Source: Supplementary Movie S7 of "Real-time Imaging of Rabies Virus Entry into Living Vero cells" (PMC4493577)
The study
The authors label particles of a live attenuated rabies vaccine strain, SRV9, with a fluorescent dye and follow single particles in living Vero cells by confocal microscopy, to study how the virus reaches, enters and travels within the cell.

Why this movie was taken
It is the drug-treated member of a pair; the other movie shows an untreated cell. Here the Vero cells were pretreated with 60 µM nocodazole for 50 min to depolymerise microtubules, and the drug was kept in the medium. Red is Cy5 on the virus particles. Green is DiO, a lipophilic dye that labels the cell membrane and also, nonspecifically, vesicles inside the cell. Yellow is where red and green overlap. Single panel, a two-dimensional view, so movement in depth is not measured. Imaging was done about 30 min after infection, at 13.4 s per frame; the file has 46 frames (about 10 min if none are repeated). No clock or scale bar is visible in the frames checked.

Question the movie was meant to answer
How do the virus particles behave over time in a cell treated with nocodazole?

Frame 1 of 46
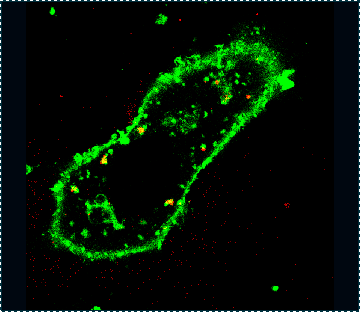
This Vero cell has apparently taken rabies virus into its cytoplasm even though its microtubules should be largely gone. Eight Cy5-positive spots lie inside the DiO-labelled plasma membrane, and most overlap or touch DiO-labelled vesicles. That fits virus held in endosomes, although a single optical plane cannot prove enclosure, and one spot may hold several virions. The still appears to belong after the last frame, so it shows the cell about 10 min into imaging, roughly 40 min after infection, and is not a starting point for motion.

From other work, rabies glycoprotein drives uptake mainly through clathrin-coated pits, and in neurons the virus travels inside endosomes until acidification allows fusion (PMC4963122). Dynein normally hauls such endosomes along microtubules toward the cell centre. Nocodazole binds tubulin and removes those tracks while leaving actin in place, so the experiment asks which movements survive without them.

The virus-bearing vesicles are dispersed: several sit just beneath the membrane beside the large dye-free region, probably the nucleus, and others are spread through the cytoplasm at one end of the cell. They have not gathered into one perinuclear cluster, as expected if inward transport is impaired, but a still cannot show motion. The faint Cy5 specks outside the cell are probably background or unbound dye, with perhaps some free virus.

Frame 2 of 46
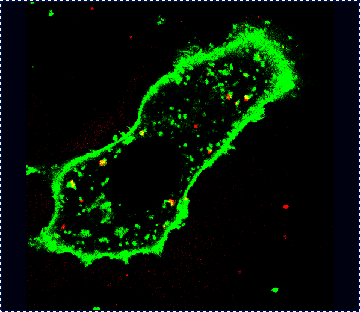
The continuous recording starts here, with virus already scattered through a cell that has broad, membrane-rich ends. About a dozen Cy5 spots lie in or against the cell. Those flanking the nucleus and the pair in the far end overlap DiO, as expected for virus in endosomes. Two others have little or no DiO over them: one in the middle of the far end, and one just beneath the membrane at the nuclear end's corner. DiO labels vesicles incompletely, so this does not show that their virus is free in the cytoplasm.

The whole outline and many small vesicles differ from the opening still, which appears to belong to the end of the recording. The difference between these two images is therefore not a sudden change of shape, new entry or vesicle movement.

The plasma membrane is thick and bright at the far tip, and small protrusions stand along the nuclear end, so the cell still holds spread, probably attached edges. A loose arc of DiO membrane partly surrounds a dye-free area beside the nucleus, perhaps a vacuole. Nothing can yet be said about motion; the scattered arrangement alone fits weak inward transport, but virus may simply have had too little time to gather.

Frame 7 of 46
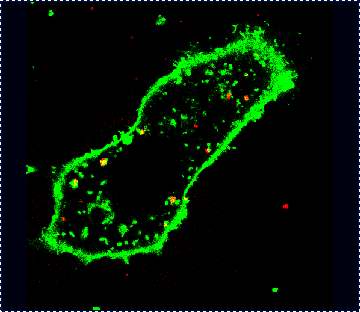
The virus-bearing vesicles remain confined for about a minute, as if trapped in a cytoplasm that has lost its long-range tracks. The paired Cy5 spots in the far end of the cell and those flanking the nucleus shift by less than about a vesicle width. The Cy5 spot outside the cell also holds its place, so stage drift is not masking a run.

The clearest exception is the small spot beneath the membrane at the nuclear end's corner. It creeps slightly more than a vesicle width along the membrane, mostly in the first three or four frames, then slows. It does not head for the nucleus and carries little DiO. Cortical actin flow or local contraction could have pushed it, though a surviving short microtubule cannot be excluded.

The cell edge draws in at the same time, and the projected cell area falls by about 4%. In other cells, nocodazole frees GEF-H1 from microtubules, which activates RhoA and shrinks the cell (PMC7399486); that may be happening here, but this movie does not report RhoA.

One Cy5 spot in the middle of the far end stays almost still without obvious DiO around it. That does not show genome release, since the dye reports particles, not fusion. DiO vesicles without virus also jostle locally, suggesting a general transport defect.

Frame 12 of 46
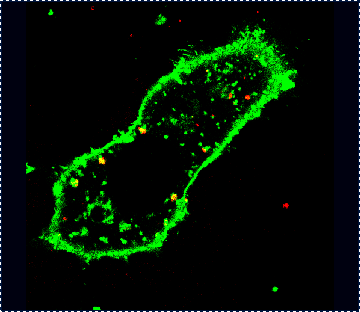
The virus-bearing vesicles are still caged, and after just over two minutes none has made a directed run. Over the last minute, the Cy5 spots flanking the nucleus and the pair in the far end of the cell stayed within about a spot width of where they were.

The small spot at the nuclear end's corner, which crept earlier, swings toward the membrane and then back inward. That reversal fits jostling in a crowded, actin-rich cytoplasm better than steady motor hauling. A spot near the opposite membrane drifts slightly inward late in the interval, but by less than its own width, too little to count as retrograde transport.

One spot changes without travelling. In the far-end pair, the one nearer the membrane loses most of its DiO overlap while its Cy5 stays bright and in place. Other virus spots keep theirs, so general bleaching of DiO does not explain it. The DiO vesicle may have moved off, turned, or lost dye through membrane exchange. Virus fusion is possible but is not reported by a dye on the particle.

DiO vesicles surrounding a round dye-free area beside the nucleus keep their ring-like arrangement, so virus-free membranes are also poorly mixed; the area may be a vacuole. The cell edge continues to draw in slightly.

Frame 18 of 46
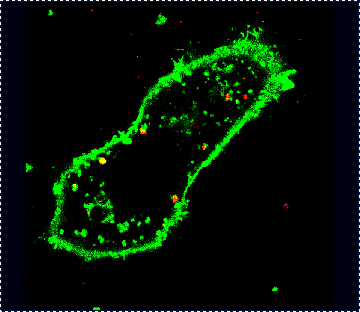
The cytoplasm still confines the virus-bearing vesicles, about three and a half minutes into filming, and again none makes a directed run. Over these 80 s the Cy5 spots flanking the nucleus move by less than their own width. The far-end pair shifts together by about half a spot width while the spot outside the cell stays put, so local deformation of the cytoplasm probably carried both, rather than separate motors.

One vesicle near the membrane at the nuclear end slips about half a width along the cell edge, mostly in one step, and its DiO patch and Cy5 both shrink, as if part of it left the plane. The outer spot of the far-end pair has now lost nearly all DiO overlap but keeps its Cy5, whereas a spot beside the nucleus remains well covered. The loss is therefore local to that vesicle, though its cause is not visible.

Two small Cy5 spots that had little DiO, one in the middle of the far end and one at the corner of the nuclear end, fade until they are barely detectable. A move out of the plane, bleaching or virus disassembly could each do this. The spot outside the cell is dimmer too, so the fading is not evidence of genome release.

A faint Cy5 spot recurs at the rim of the DiO ring. It may be virus beside or on a vacuole-like compartment, but it is too weak to show fusion.

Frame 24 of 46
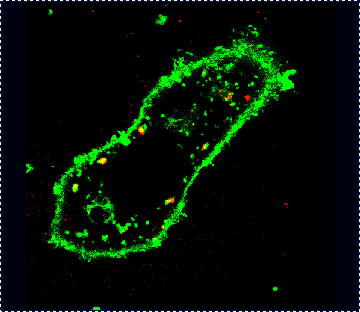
The cytoplasm still holds most virus-bearing vesicles in place at nearly five minutes, although two now creep inward. One beside the nucleus separates from the membrane by a bit over half its width, and a smaller Cy5/DiO spot in the far end moves about its own width away from the nearby edge. Both advance in small steps over a little more than a minute, so this is not a fast run. Cortical contraction or actin flow probably displaces them, since the cell edge is also drawing in, but slow motor pulling on residual microtubules remains possible.

The Cy5 spot near the membrane between the nucleus and the far end nearly loses its DiO overlap late in the interval, then regains it while barely moving. This reversal shows that virus and membrane can look separated without virus release, probably through vesicle rotation or small depth changes.

The far-end cluster gains Cy5, with a second compact spot beside it in a DiO haze. Extracellular Cy5 background jumps in the same frame, so detection probably changed and this cannot be counted as new uptake. The projected cell area is now about 11% below its start. The DiO ring beside the nucleus persists.

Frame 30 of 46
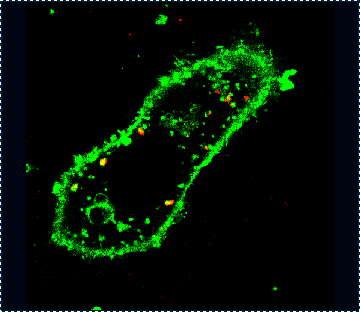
The cytoplasm still restricts the virus-bearing vesicles about six minutes into filming, but the slow creep beside the nucleus has not ended. That vesicle moves another half width away from the membrane, without a fast step, while the small far-end spot that crept earlier stays where it arrived. Another Cy5 spot, near the membrane between the nucleus and the far end, shifts about half its width back toward the edge, and its DiO overlap falls, then partly returns. Movement in both directions favours cortical deformation or jostling over general dynein hauling.

The cell itself makes the larger movement. Its far tip pulls back from a bright DiO patch that stays put, opening a gap. The patch is probably adherent membrane left behind as the edge retracts, which fits actomyosin contraction without proving it.

A small Cy5 spot deeper in the far end holds still and then steps a little more than its own width toward the nuclear end, where it overlaps a DiO vesicle. This could be a brief tug by a motor or contact between vesicles, but the step is too short to tell.

A smaller DiO-bounded compartment becomes distinct against the existing ring, perhaps a neighbouring vacuole coming into focus. Extracellular Cy5 specks decline again, yet the compact spot beside the far-end cluster remains, so that one is probably a real particle whose arrival was not seen.

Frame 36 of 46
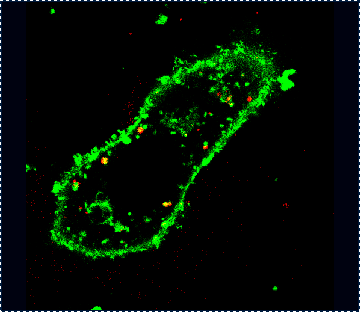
The cytoplasm still prevents any fast run at nearly seven and a half minutes, but one vesicle beside the nucleus keeps creeping away from the membrane. Its displacement since the creep began about four minutes ago adds up to roughly two of its widths, in many small steps. The neighbouring cell edge has also drawn in, so contraction probably carries it, although slow pulling on a residual microtubule remains possible. The Cy5 spot that stepped toward the nuclear end in the last interval goes no further, which favours a transient contact or tug. A far-end spot moves roughly half its width toward the membrane, so there is no common inward direction.

The cell is close to its most contracted, with a projected area about 15% below its start, and the DiO patch beyond the far tip remains separated from the edge. A slow focus change may contribute, especially at the blurred upper margin of that end.

At the corner of the nuclear end, Cy5 becomes patchy on the membrane-facing side of a vesicle in the latest frame. Faint Cy5 also flickers beside the DiO ring, but extracellular specks rise at the same moment, so neither shows virus splitting, release or delivery to that compartment. The ring's lower side fades, probably as it shifts slightly out of focus; rupture of a vacuole cannot be inferred.

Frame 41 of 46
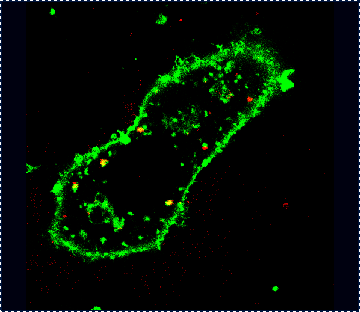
The cytoplasm still confines the virus-bearing vesicles at about eight and a half minutes. Over this interval, the Cy5 spots flanking the nucleus and the DiO-poor one near the far-end membrane move by less than their own width. The vesicle that had crept away from the membrane beside the nucleus turns back, undoing part of its advance, as expected from jostling or cortical deformation rather than steady dynein hauling.

The cell looks wider again: the far tip meets the DiO patch it had left behind and the projected area rises by about 5%. Almost all of this happens in one frame step, together with changes in the DiO ring and many small vesicles, so a focus shift or a pause in recording explains it better than sudden spreading. The patchy Cy5 at the corner of the nuclear end becomes compact in that same step and the ring closes, so neither virus splitting nor vacuole rupture is supported.

The small Cy5 spot that had stepped in the far end disappears at the same step and is back in its place three frames later, again as if it left the plane. The clustered Cy5 breaks up and dims in the latest frame, so it could be a depth change rather than virus release. Virus-free DiO vesicles keep rearranging locally, so the cytoplasm remains active although long-range transport is absent.

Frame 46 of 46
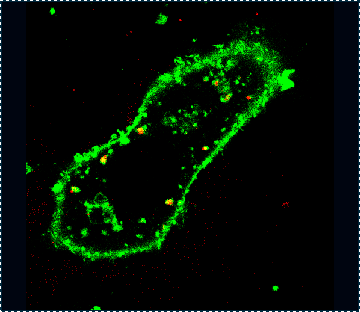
The cytoplasm confines the virus-bearing vesicles to the end, nearly ten minutes into filming. Those flanking the nucleus finish within about a spot width of where this interval began, and the DiO-poor Cy5 spot near the far-end membrane also stays in place.

They are not rigidly fixed, however. At the corner of the nuclear end, Cy5 swings from one side of its DiO patch to nearly the opposite side, mostly in one frame step, while the pair hardly travels. The vesicle probably turns or changes shape in place, or virus and membrane jostle against each other. In the far end, the dispersed Cy5 becomes compact again and overlaps DiO, favouring the earlier depth-change explanation over virus release.

At the last frame, the small spot beside this cluster vanishes from its place and a brighter one appears slightly more than a spot width closer to the outer membrane, on a DiO patch. The misplaced opening still shows it there again, so it is not a one-frame flicker. It may be the same particle after a short outward step, or another coming into focus.

Across the movie, local motion survives without long-range inward transport, consistent with a requirement for microtubules. Some virus spots in the untreated cell of the pair travel much further, but one cell each cannot prove the cause, and brief runs between frames or in depth could be missed.

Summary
Nocodazole should remove the microtubule tracks along which dynein normally carries virus-bearing endosomes inward. In this Vero cell, Cy5-labelled rabies particles remain dispersed, most beside or overlapping DiO-labelled vesicles, and they jostle locally. Frame 1 belongs after frame 46, and frames 19 and 20 are one image, so the continuous record is frames 2–46, about 9.6 min. A small spot at the nuclear end's corner creeps along the membrane in the first minute (frames 2–7), then reverses slightly. By frame 18 (3.6 min), one of the far-end pair has lost nearly all DiO overlap without moving, and two small DiO-poor spots have faded. One vesicle beside the nucleus creeps about two widths away from the membrane between frames 18 and 36 (3.6–7.4 min), then partly turns back. At the end, virus and DiO in the corner vesicle rearrange almost in place. No fast inward run or perinuclear gathering appears.

Meanwhile the cell contracts. Its projected area falls by about 15% by frame 36, and the far tip leaves an adherent-looking DiO patch behind. An abrupt partial recovery at frame 37 is probably a focus shift or recording pause, but about 10% of the area is still lost at the end.

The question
In this treated cell, virus particles mostly stay confined: they shift, reverse or change position relative to DiO membrane, but do not travel far. The main spots finish within about one to one and a half of their own widths of where they started, and external debris shows only slight stage drift.

The untreated cell of the pair gives a useful contrast. With the same strict frame-to-frame tracking, 3 of 20 spots there moved more than 10 pixels between their first and last detections, against 0 of 16 here. The fastest tenth moved at least 5.5 pixels in five frame steps, against 3.1 here. Typical spots barely moved in either cell (medians 1.1 and 1.4), so the drug's likely effect is on occasional longer travel rather than on jostling. This supports, but does not prove, a need for microtubules: there is one cell each, pixel scales are not stated, and microtubule loss is not visualised. Mouse polyomavirus is likewise held at the cell periphery by microtubule-disrupting drugs (PMC4014599). Runs shorter than 13.4 s and movement in depth could be missed.

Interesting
First, the cell contracts while most virus vesicles hardly move, and the one sustained creep accompanies withdrawal of the nearby edge. Nocodazole activates RhoA through GEF-H1 and shrinks other cells (PMC7399486), so contraction may carry that vesicle. I am fairly sure of the association, unsure of the cause. Blebbistatin, with membrane and virus tracked together, would test it.

Second, one far-end spot loses its DiO early and stays nearly bare, while others keep theirs, and Cy5 changes sides on the corner vesicle. Vesicle rotation, exchange of dye or a separating neighbour could explain these. Confinement need not block fusion: a related rhabdovirus, vesicular stomatitis virus, uncoats without microtubules (PMC2904772). A content or fusion reporter with Rab5 and Rab7 markers would decide.

Third, a DiO ring beside the nucleus persists, open or closed by turns, with faint Cy5 sometimes at its rim. It could be a swollen endosome or a vacuole, perhaps drug-induced; virus delivery there is only a guess. LAMP1, a fluid-phase tracer and uninfected drug-treated controls would help.

